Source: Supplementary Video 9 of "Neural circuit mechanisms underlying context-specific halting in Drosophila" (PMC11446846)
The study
The authors use genetic drivers, connectome data, behaviour and imaging to study neurons that may control halting in adult Drosophila. BRK neurons are six ascending neurons, one cell body in each of the six leg-segment neuromeres of the ventral nerve cord (VNC).

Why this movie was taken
To record BRK activity while a fly behaves. Adult females (BRK-Gal4>Act88F:Rpr; UAS-GCaMP6f; UAS-tdTomato) are tethered over an air-supported ball with the VNC exposed. BRK axons in the VNC are imaged by two-photon microscopy (volumes at 2 Hz), synchronised with a side-view camera (200 Hz). Two flies are shown side by side, each with behaviour in greyscale on the left and calcium signal in false colour on the right (GCaMP6f, brighter when calcium rises; purple low, yellow high, judged from the frames). A coloured square marks the onset of leg rubbing: front legs in Fly 1 (orange), hind legs in Fly 2 (red). White arrowheads mark places the authors point to. Played at 0.2x speed; no clock or scale bar. Image orientation is not stated.

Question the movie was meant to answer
Does the calcium signal in BRK axons change in relation to leg rubbing, and if so, where and when?

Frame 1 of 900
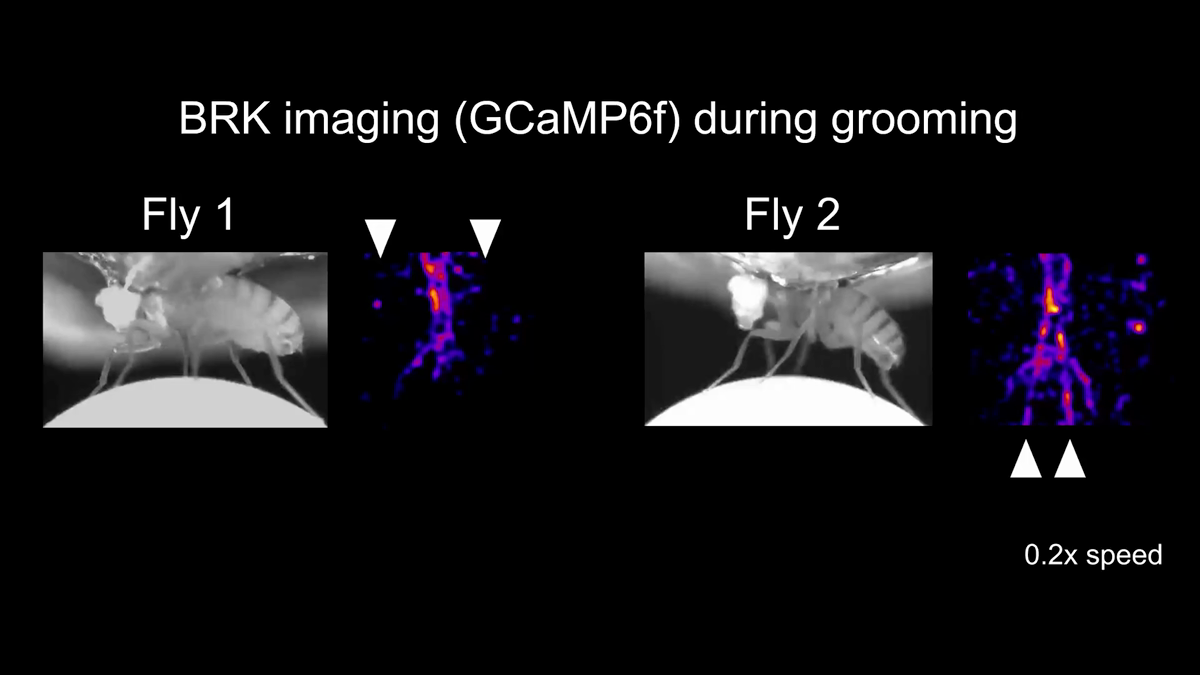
BRK neurons are ascending cells, one in each leg neuromere of the VNC, so each can in principle carry a signal from one leg's circuitry to the rest of the cord and the brain. The study reports that they act as a brake, stiffening leg joints and suppressing stepping. A grooming fly needs something similar: it must stay put, supported by some legs, while others rub. The Act88F:Rpr transgene kills the indirect flight muscles, which opens a path to the VNC in a behaving fly. GCaMP6f reports calcium entering BRK axons as they fire, though volumes at 2 Hz give only coarse timing.

Both flies appear to be standing with their legs down on the ball, and no square marks rubbing yet. In both, BRK calcium signal is concentrated in the midline axon tract, with a few hot spots and weaker branches diverging from it in Fly 2. This uneven glow probably combines resting calcium with dense axon packing, so one frame cannot show that those axons are firing. Fly 1's arrowed flanks are nearly dark, while Fly 2's arrowed branches already carry some signal. If anterior is up, the arrowheads mark front-leg and hind-leg regions respectively, so the test is whether each brightens when its own legs rub.

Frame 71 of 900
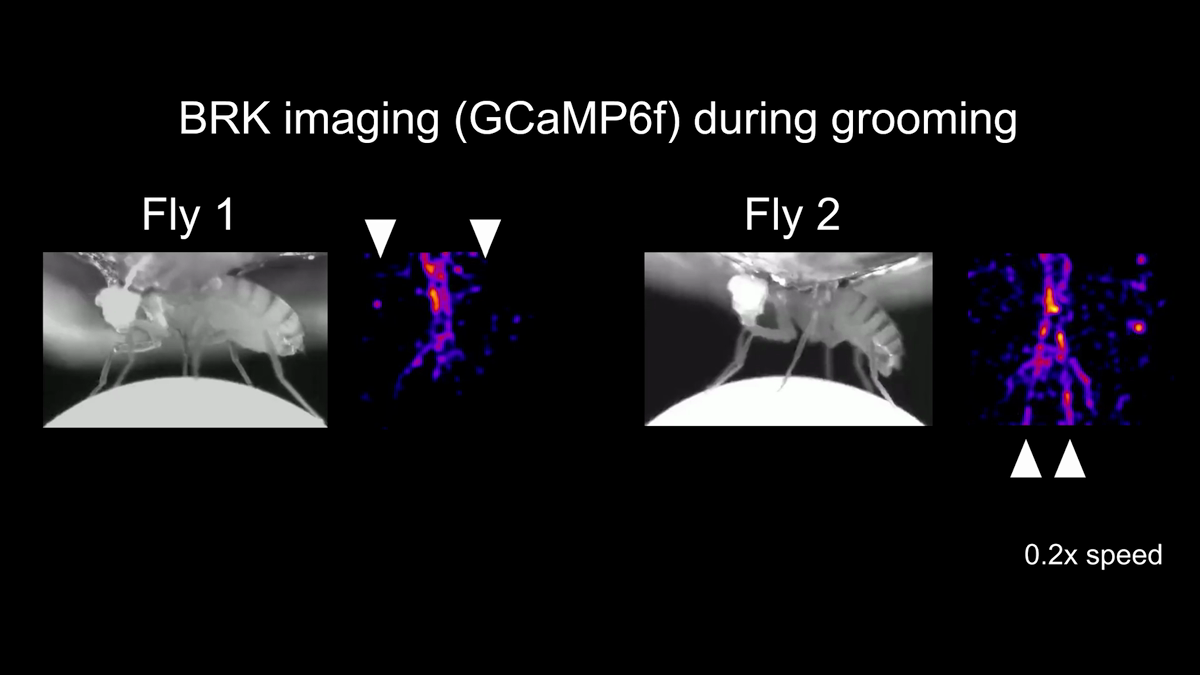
Fly 2 takes a brief bout of steps and then stops, while Fly 1 holds its stance. Early in the interval Fly 2 lifts and swings its legs, with a front leg reaching forward and then off the ball, and the hind legs moving in closer together. By about halfway the feet are planted, and only the abdomen shifts slightly after that. Fly 2 was therefore probably between steps in the first frame, not settled as I described it. Bringing the hind legs together may prepare for rubbing, but no marker appears and no rubbing is visible.

The BRK picture is still the first volume in both flies, so it cannot show whether BRK axons responded to this stop. At 2 Hz and 0.2x playback one volume stays on display for the whole interval while the legs move many times. The next volume will be the first that can report on Fly 2's stop.

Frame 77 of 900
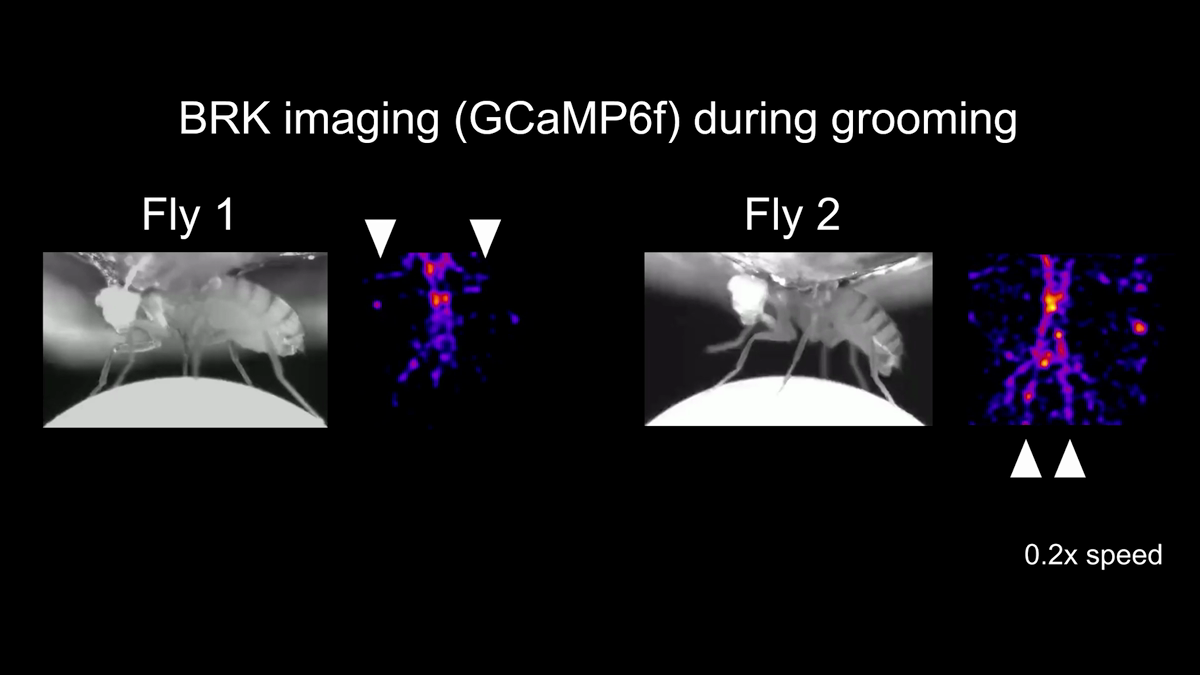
Fly 2 breaks its brief stop by lifting a front leg off the ball and holding it out in front of the head, while its other visible legs stay planted. This is probably the swing phase of a step or a reach, since the leg meets nothing to rub against and no marker appears. Fly 1 keeps its stance.

The calcium picture has now refreshed in both flies, and BRK axons show no coordinated rise. In Fly 2, hot spots shift along the midline tract, and of the two arrowed branches one gains a small spot while the other loses one. Such uncoordinated shifts fit volume-to-volume noise or slight tissue movement better than a hind-leg response. Fly 1's arrowed flanks show only faint specks.

This is the first volume that could have caught Fly 2's stop, so a pause of a few tenths of a second seems not to need strong hind-leg BRK activity, although one slow volume could miss a brief response.

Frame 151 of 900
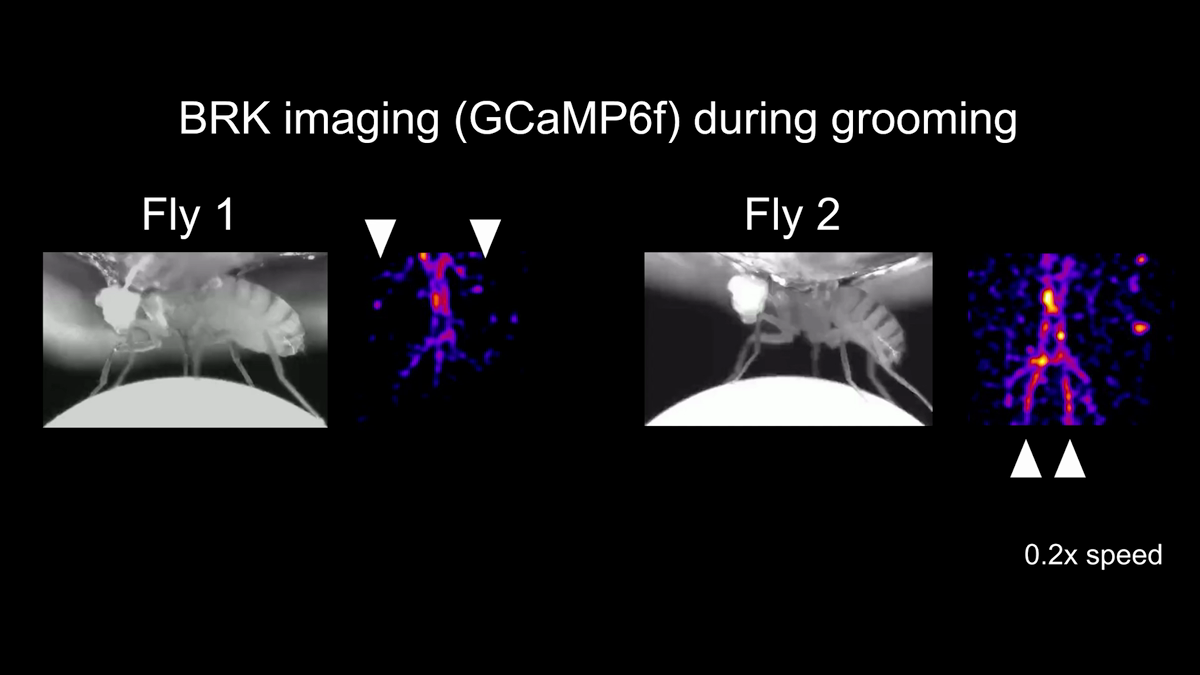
Fly 2 now walks. The front leg it had lifted comes down ahead of the head, supporting a step rather than a reach, and the front and hind legs then swing and plant repeatedly, with a hind foot leaving the ball behind the abdomen more than once. Fly 1 holds its stance. Neither fly is marked as rubbing.

BRK calcium refreshes only at the end of the interval. In Fly 2 both arrowed branches are then brighter along much of their length, unlike the uncoordinated spots in the previous volume. This paired rise could mean that BRK axons, probably those serving the hind legs, are becoming active before the marked onset of rubbing, perhaps as walking ends, or that they respond to hind-leg stepping itself. Tissue movement during walking could also bring the branches into better focus, so one volume cannot decide.

In Fly 1, midline hot spots shift, but the arrowed flanks stay nearly dark, consistent with no front-leg rubbing yet.

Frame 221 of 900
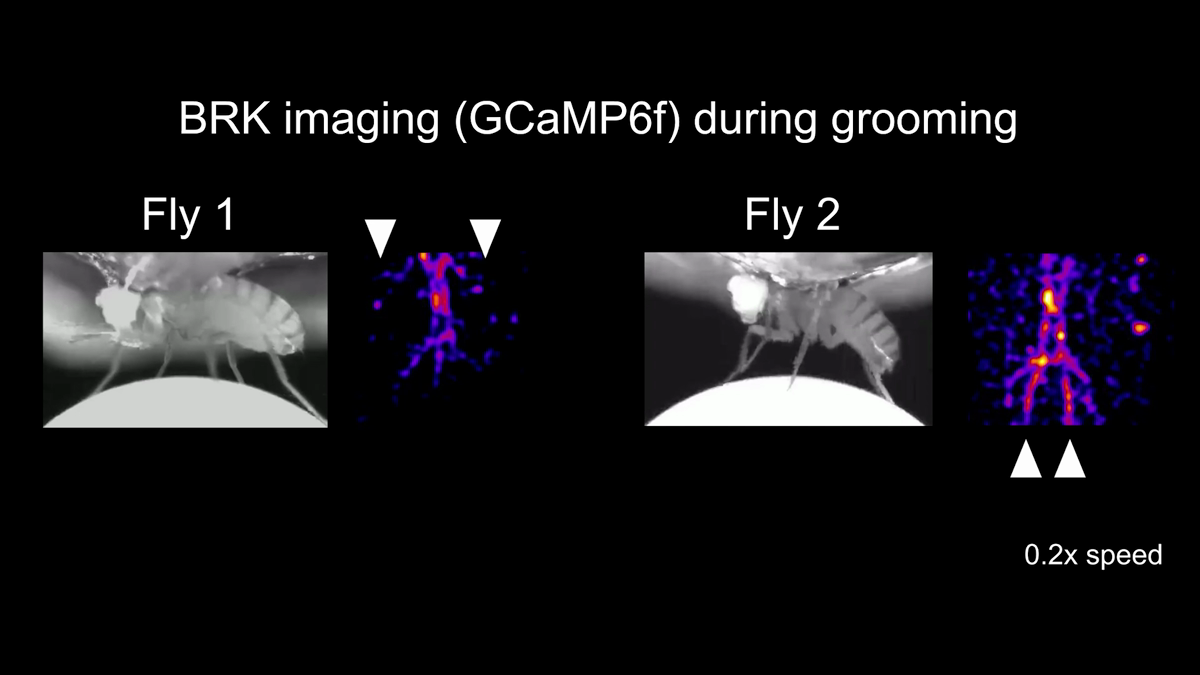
Fly 1 leaves its long stance and starts to walk while Fly 2 keeps walking, so both leg motor systems are now active, with neither fly marked as rubbing. From about halfway through the interval, Fly 1's planted feet slide backward with the ball, and its legs swing in turn from back to front: a hind leg, then a middle leg, then a front leg, which reaches out beneath the head and lands before the next front-leg reach. This order fits the step cycle of walking better than bringing the front legs together, and no contact between them is evident. In Fly 2, front legs repeatedly lift ahead of the head and come back down, a hind foot lifts at least twice, and a middle leg swings forward, as expected of walking.

The BRK calcium picture does not refresh in either fly. The brighter hind branches in Fly 2 are therefore still the single volume described before, not evidence of sustained activity through these steps. Likewise, Fly 1's dark flanks say nothing yet about BRK activity during its new leg movements. The next volume will be more informative.

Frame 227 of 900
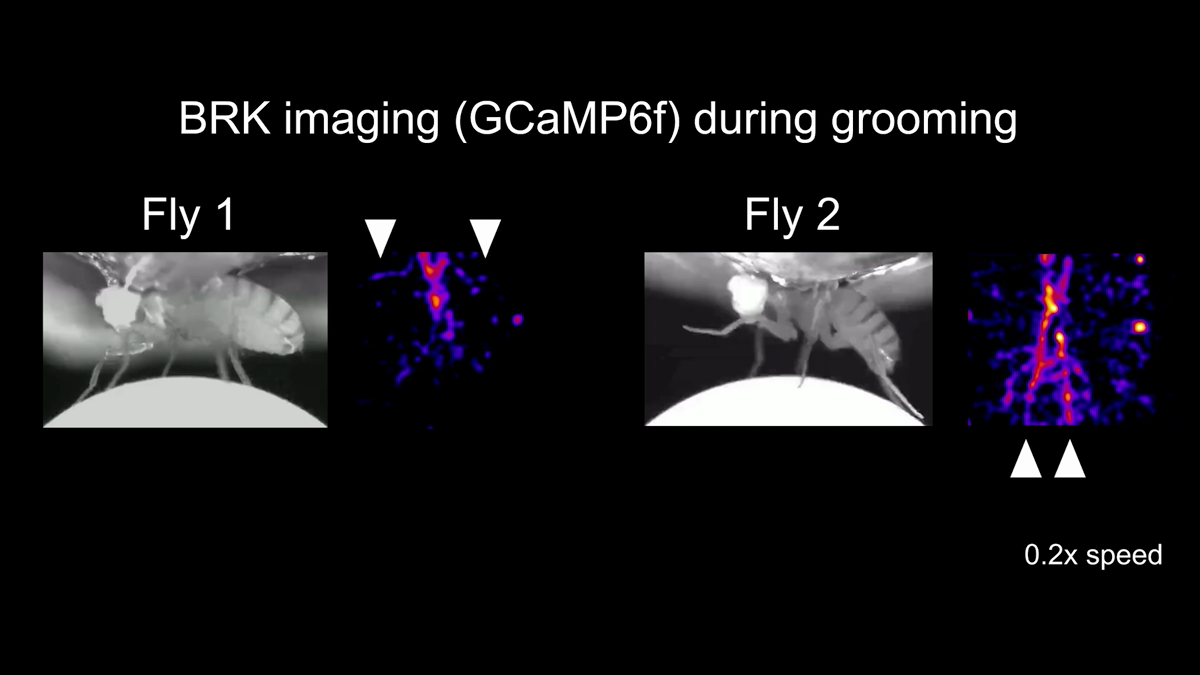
Both flies are still repositioning their legs, and BRK axons show no sustained rise at the arrowed sites. Fly 1 draws its extended front leg back beneath the head, and the hind foot that was planted far behind the abdomen is now much closer under the body. This looks more like stepping than rubbing, although the legs overlap under the head. Fly 2 swings a front leg forward off the ball while its hind legs stretch back close together. That could be late stance or the approach to rubbing, but no marker appears.

The calcium picture has refreshed. In Fly 2, the paired rise has not held: one arrowed branch has dimmed toward its far end, while the other keeps patchy bright spots. This weakens my suggestion that hind-leg BRK axons were building activity before rubbing, and makes noise, focus shifts or a brief response to stepping more likely. Fly 1 shows a faint thin process near one arrowhead without a matching rise opposite, too weak to call a front-leg response.

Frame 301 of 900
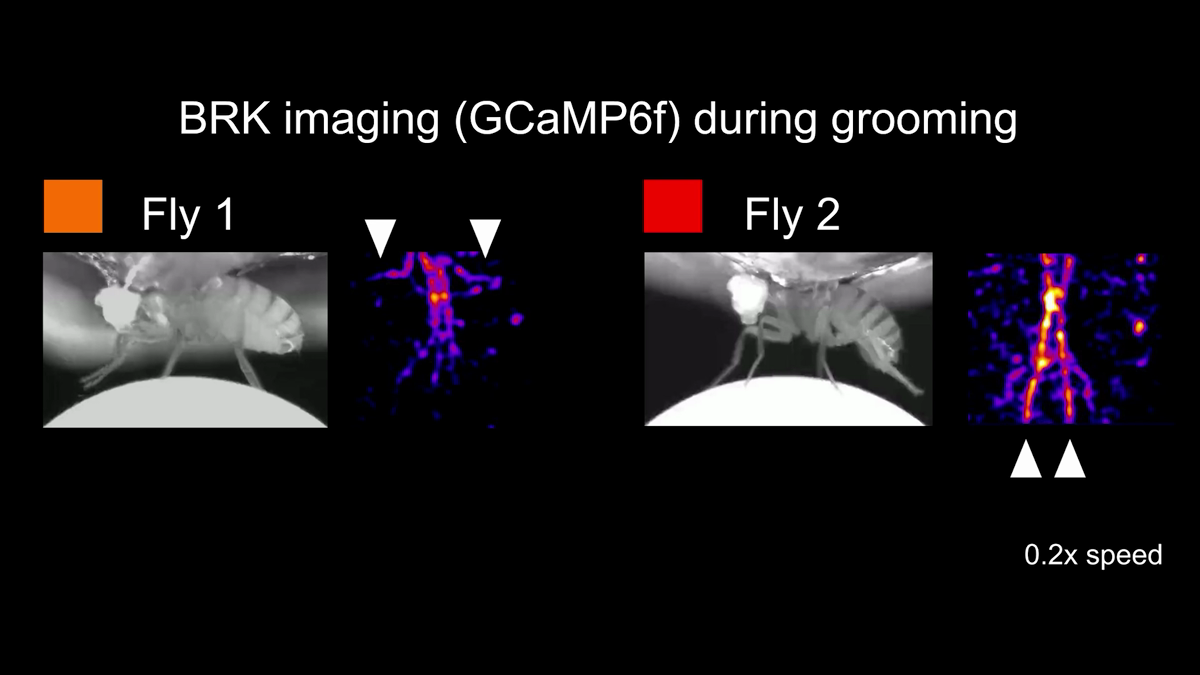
Both flies now stop stepping and then turn to rubbing, and BRK calcium rises at the arrowed sites. Fly 2 plants its legs early in the interval and stands almost still for about a quarter of a second. A front leg then makes one last swing while the hind legs come off the ball and close together behind the abdomen. Fly 1's middle and hind feet also settle early and hardly move after that, while a front leg reaches out, comes down and lifts again before both front legs leave the ball. Each fly has therefore halted its supporting legs shortly before the onset marker.

The calcium volume refreshes only at the end, as the markers come on. In Fly 1, paired side branches appear beneath both arrowheads, still dim; the faint process I discounted earlier is probably one of them at lower signal. In Fly 2, one hind branch about doubles in displayed signal while the other rises little but becomes more continuous. This fits BRK cells being recruited by segment, probably to stabilise posture. However, midline signal also rises in Fly 2 and posterior processes strengthen in Fly 1, so recruitment may be broader. One volume cannot show whether calcium leads rubbing or belongs to the halt before it, nor exclude a focus shift.

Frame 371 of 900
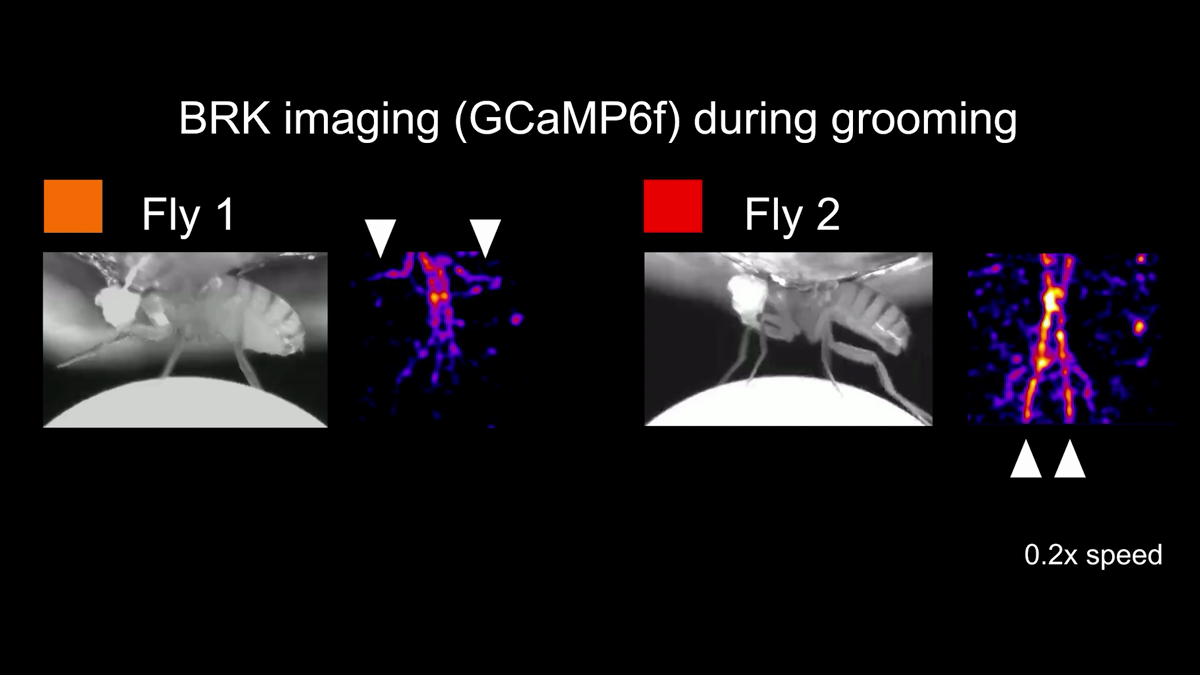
Both flies now rub their legs while the rest of the body holds still, which is the state a brake on stepping should serve. Fly 2's front and middle feet stay planted in the same places throughout, in contrast to the repeated steps before onset. Its hind legs alternately part and come together behind and beneath the abdomen, flexing and then stretching out backward, as expected when one leg sweeps along the other. Fly 1 keeps its front legs off the ball and close together, moving them forward and back beneath the head, with its visible middle and hind feet fixed. Each fly is therefore suppressing stepping in the supporting legs while the rubbing pair stays free to move, so any BRK braking must spare the rubbing joints or be overridden there.

The BRK calcium picture is unchanged in both flies because it has not refreshed. The bright side branches in Fly 1 and hind branches in Fly 2 are still the single volume from rubbing onset, so the next volume will test whether the rise lasts.

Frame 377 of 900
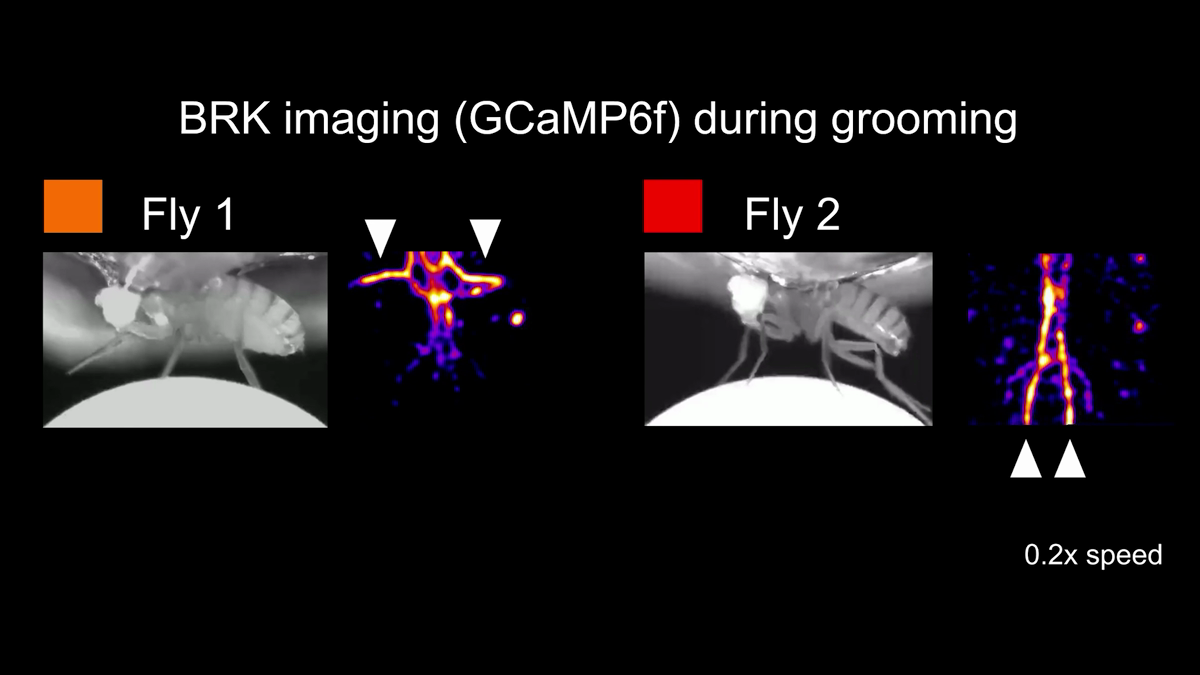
BRK axons stay active as rubbing continues, and in each fly the rise is strongest in the segment whose legs are rubbing. The calcium volume has refreshed. In Fly 1, both side branches under the arrowheads have gone from patchy to bright and continuous, a more than fourfold rise on the display scale. In Fly 2, both hind branches brighten by about a third. Because GCaMP6f decays within a few hundred milliseconds and volumes are about half a second apart, a second, stronger rise suggests continued firing rather than one lingering transient.

In Fly 1 the rise extends to the midline stretch that the side branches join and to an isolated bright spot beside the tract, probably a cell body or neurite of an active BRK cell. Its far posterior processes do not rise, and Fly 2's curved side processes weaken, so a general rise or gain change is unlikely, and a focus shift is less likely. This weakens my suggestion of broader recruitment in Fly 1. Fly 2's midline tract brightens only slightly, as would fit hind-leg axons carrying activity anteriorly.

The supporting feet stay planted in both flies, consistent with a BRK brake on stepping, though correlation alone cannot show it.

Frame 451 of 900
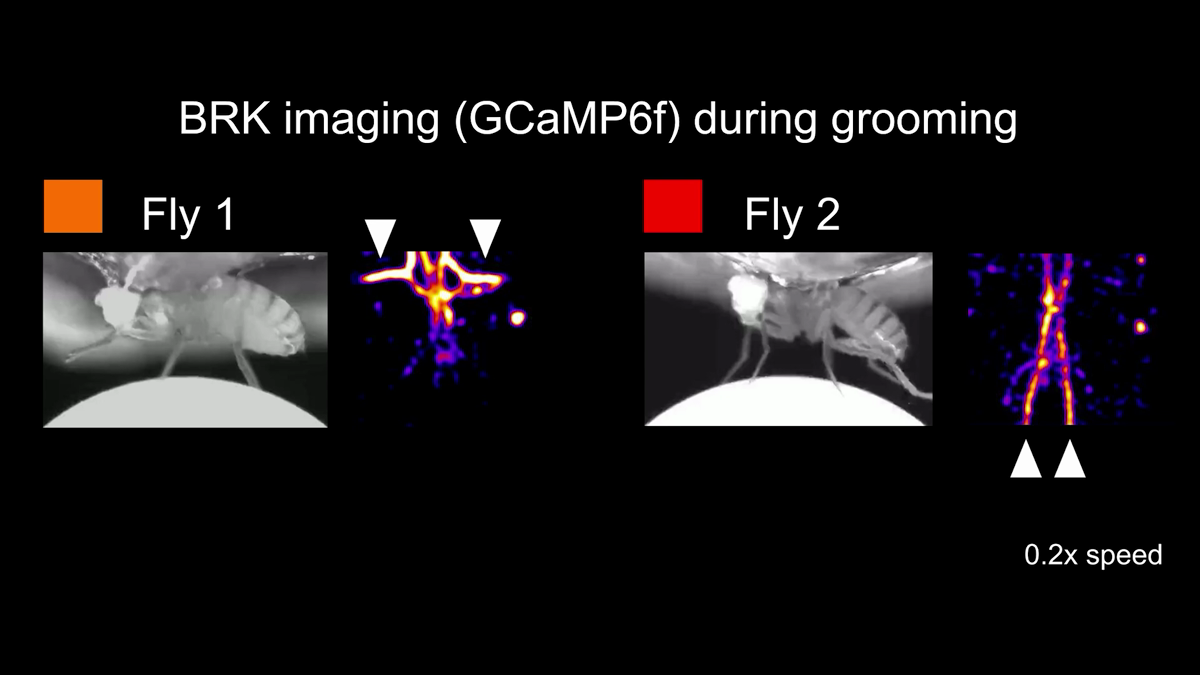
Both flies keep rubbing, but their BRK responses now diverge: front-leg axons in Fly 1 climb further, while hind-leg axons in Fly 2 ease off. Calcium refreshes only at the end of the interval. In Fly 1, both arrowed branches reach the top of the display range along much of their length while the posterior processes stay weak. This is the third volume in a row with a stronger response there, so firing has probably continued while the front legs shuttle beneath the head.

In Fly 2, both hind branches remain continuous but are thinner and dimmer, and the midline tract and one curved side process fade too. BRK drive may vary within a bout, perhaps with leg posture, since the hind legs end lifted higher, close under the abdomen. Because unarrowed processes fade as well, a focus shift is also plausible.

The supporting feet stay planted in both flies, so stepping remains suppressed even as Fly 2's signal falls; the halt does not visibly require peak BRK calcium.

